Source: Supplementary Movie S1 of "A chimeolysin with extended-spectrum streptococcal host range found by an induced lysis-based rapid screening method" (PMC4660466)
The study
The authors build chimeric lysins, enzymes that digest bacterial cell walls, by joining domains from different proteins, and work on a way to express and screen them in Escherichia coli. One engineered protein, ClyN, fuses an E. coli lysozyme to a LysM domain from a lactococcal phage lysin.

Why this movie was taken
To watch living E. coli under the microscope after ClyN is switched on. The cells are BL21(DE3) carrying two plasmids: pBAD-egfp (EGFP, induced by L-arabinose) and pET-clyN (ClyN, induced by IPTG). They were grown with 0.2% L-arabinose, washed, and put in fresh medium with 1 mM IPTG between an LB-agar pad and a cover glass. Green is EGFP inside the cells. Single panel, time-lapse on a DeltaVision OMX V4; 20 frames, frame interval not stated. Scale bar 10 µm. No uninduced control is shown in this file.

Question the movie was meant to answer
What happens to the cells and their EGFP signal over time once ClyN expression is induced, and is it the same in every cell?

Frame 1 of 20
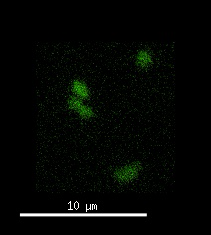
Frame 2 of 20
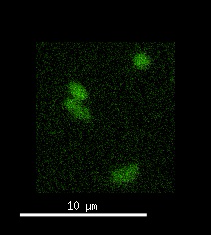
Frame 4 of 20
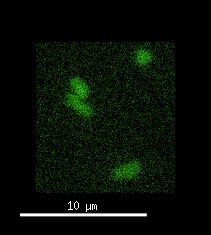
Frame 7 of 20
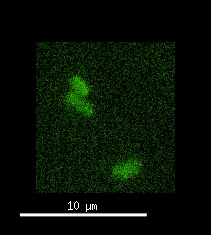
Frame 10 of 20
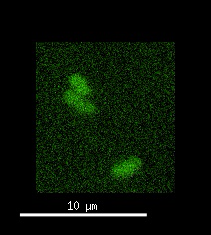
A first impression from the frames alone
Absence of growth marks the doomed rod well before it swells. Seen (EGFP plus the earlier Movie S2 measurements): the separate rod stays near 2.9 µm until it swells, while both neighbours lengthen through the same frames. Inference: the rod's fate may already differ at frame 1. Possible causes are ClyN expression burden, early wall damage, loss of membrane energy, or a cell that was already sick for unrelated reasons. If general, growth arrest would be an earlier readout of commitment than EGFP loss. It is one lysing rod against two survivors, so it is only a lead.

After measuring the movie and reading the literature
Doomed bacterium had stopped growing before it burst
In one field of bacteria making a wall-cutting enzyme, the 1 rod that later burst did not lengthen in the 11 frames before it swelled, while both surviving neighbours (2 of 2) lengthened about 10 percent; whether stopped growth foretells bursting is untested, and a bursting cell in a second field seems to have kept lengthening slowly.

First, what is missing: the predictive claim needs many cells with lysis times, an uninduced control, a ClyN reporter and a membrane-potential dye. None can be had from this file. The only second field, Figure 1G, partly goes against 'absence of growth'.

Cells switched on to make ClyN burst at different times. A round object loses its EGFP between frames 4 and 5, a separate rod swells at frame 12 and is gone at 13, and two touching cells survive to frame 20. The lead says the rod was not growing while the neighbours were.

For these three cells that is correct. Movie S2 is the same field in brightfield, with sharper outlines. Matching each cell to itself with free shift, rotation and stretch, the rod (1 of 1 doomed) stays within 2 % from frame 1 to 11, while the neighbours (2 of 2 survivors) lengthen by 10 %. Rates are about -0.1 versus +0.9 and +1.0 % per frame with three reference frames, and artificial 3-10 % stretches of the rod are recovered. Halo-to-halo length is 2.83-2.89 µm until the cell reaches 2.99 x 2.64 µm at frame 12. EGFP area seems to grow only because the displayed background rises.

Whether arrest marks doomed cells is untested. In Figure 1G, read by hand with about 3 % error and a focus change, the 1 survivor lengthens 9-10 % in 11 min; a constricted cell gone at 12 min lengthens 3-5 % (7 % in a coarser reading), with granules not separating. So it grew more slowly, but probably grew. A third cell was already fading at 8 min.

The most economical reading, inferred, is that the rod was strongly induced before frame 1. IPTG induction of BL21(DE3) can by itself almost abolish single-cell growth (PMC4985164), and the paper's ClyT culture stops rising without falling, though the empty vector continues (Figure 1B). Arrest would then report induction, and lysis follow because the product is a lysin. Early wall or membrane damage is possible: the rod is broader mid-cell in brightfield, but EGFP width barely agrees. A cell sick for other reasons cannot be excluded.

The paper reports fluorescence loss and wall deformation, not lengths. Growth arrest by induction or holin variants is known; under beta-lactams cells filament before lysis. What remains is one clean single-cell example, not a marker.

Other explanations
(1) Wall damage or membrane energy loss by ClyN itself stops growth early, about 20 %. For: rod is broader in brightfield mid-cell (2.17 vs 1.4-1.6 µm in frame 3), with a weak rim on one side already at frame 1. Against: 6 px either side of the middle the rod is about 1.6 µm and EGFP width is only slightly larger (1.2 vs 1.0-1.1 µm), so the mid-cell halo may be focus or debris; shape is steady for 11 frames. Untested: no dye, no wall label. (2) Rod non-growing for unrelated reasons and chance association with lysis, about 15 %. With 1 rod against 2 survivors this cannot be excluded. (3) Measurement artefact (focus, drift, brightness, tilt), about 5 %. Against: synthetic stretch recovered, three reference frames agree, stretch-fit and halo distance agree, neighbours measured in the same frames. For: match quality of all cells drops with time (0.87-0.94 by frames 11-12), and the lower neighbour's fit also widens by 6 % as the pair rotates.

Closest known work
Nearest opened: PMC4985164 (passages): single-cell microfluidics of E. coli BL21(DE3), IPTG almost completely abrogates growth. Same expression strain and inducer; different product (fluorescent), no lysis, no link to which cell dies. What is left as new is only that, in one ClyN field, the cell that lysed was the one not growing. PMC12162936 (opened passages): T4 holin with endolysin in E. coli, time-lapse; spherical cells mark onset, induction differs between cells, inactive holin variants arrest growth without lysis; no elongation-versus-lysis test in the passages read. PMC8372035 (opened passages): beta-lactam bulging and lysis in single E. coli; cells filament first, so arrest before lysis is not general. PMC8383311 (opened passages): single-cell lysis by GFP loss, no growth measure in the passages read. PMC4353708 (opened, no match to words searched). Search abstracts only: PMC10333910 (lysis probability rises with filamentation, opposite sign, different agent), PMC8879335 (holin arrests growth, endolysin lyses), PMC3166277 (single-cell lambda lysis times).

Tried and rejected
EGFP thresholded area as growth measure: follows the rising background. Brightfield thresholding: fragments. Pair tip-to-tip extent: only +5 % (3.93 to 4.13 µm) by frame 11, less than the cell fits because it mixes two axes, and fails late as the cells rotate (3.78 at frame 20). Brightfield mid-cell bulge as prior damage: barely supported by EGFP width. Rod/neighbour EGFP ratio as dilution measure: right direction, slope too steep, display scaling uncontrolled. S2 as independent repeat: same cells. Round object as second lysing rod: no test of elongation. Figure 1G could not be loaded for pixel measurement, so it was read by hand.

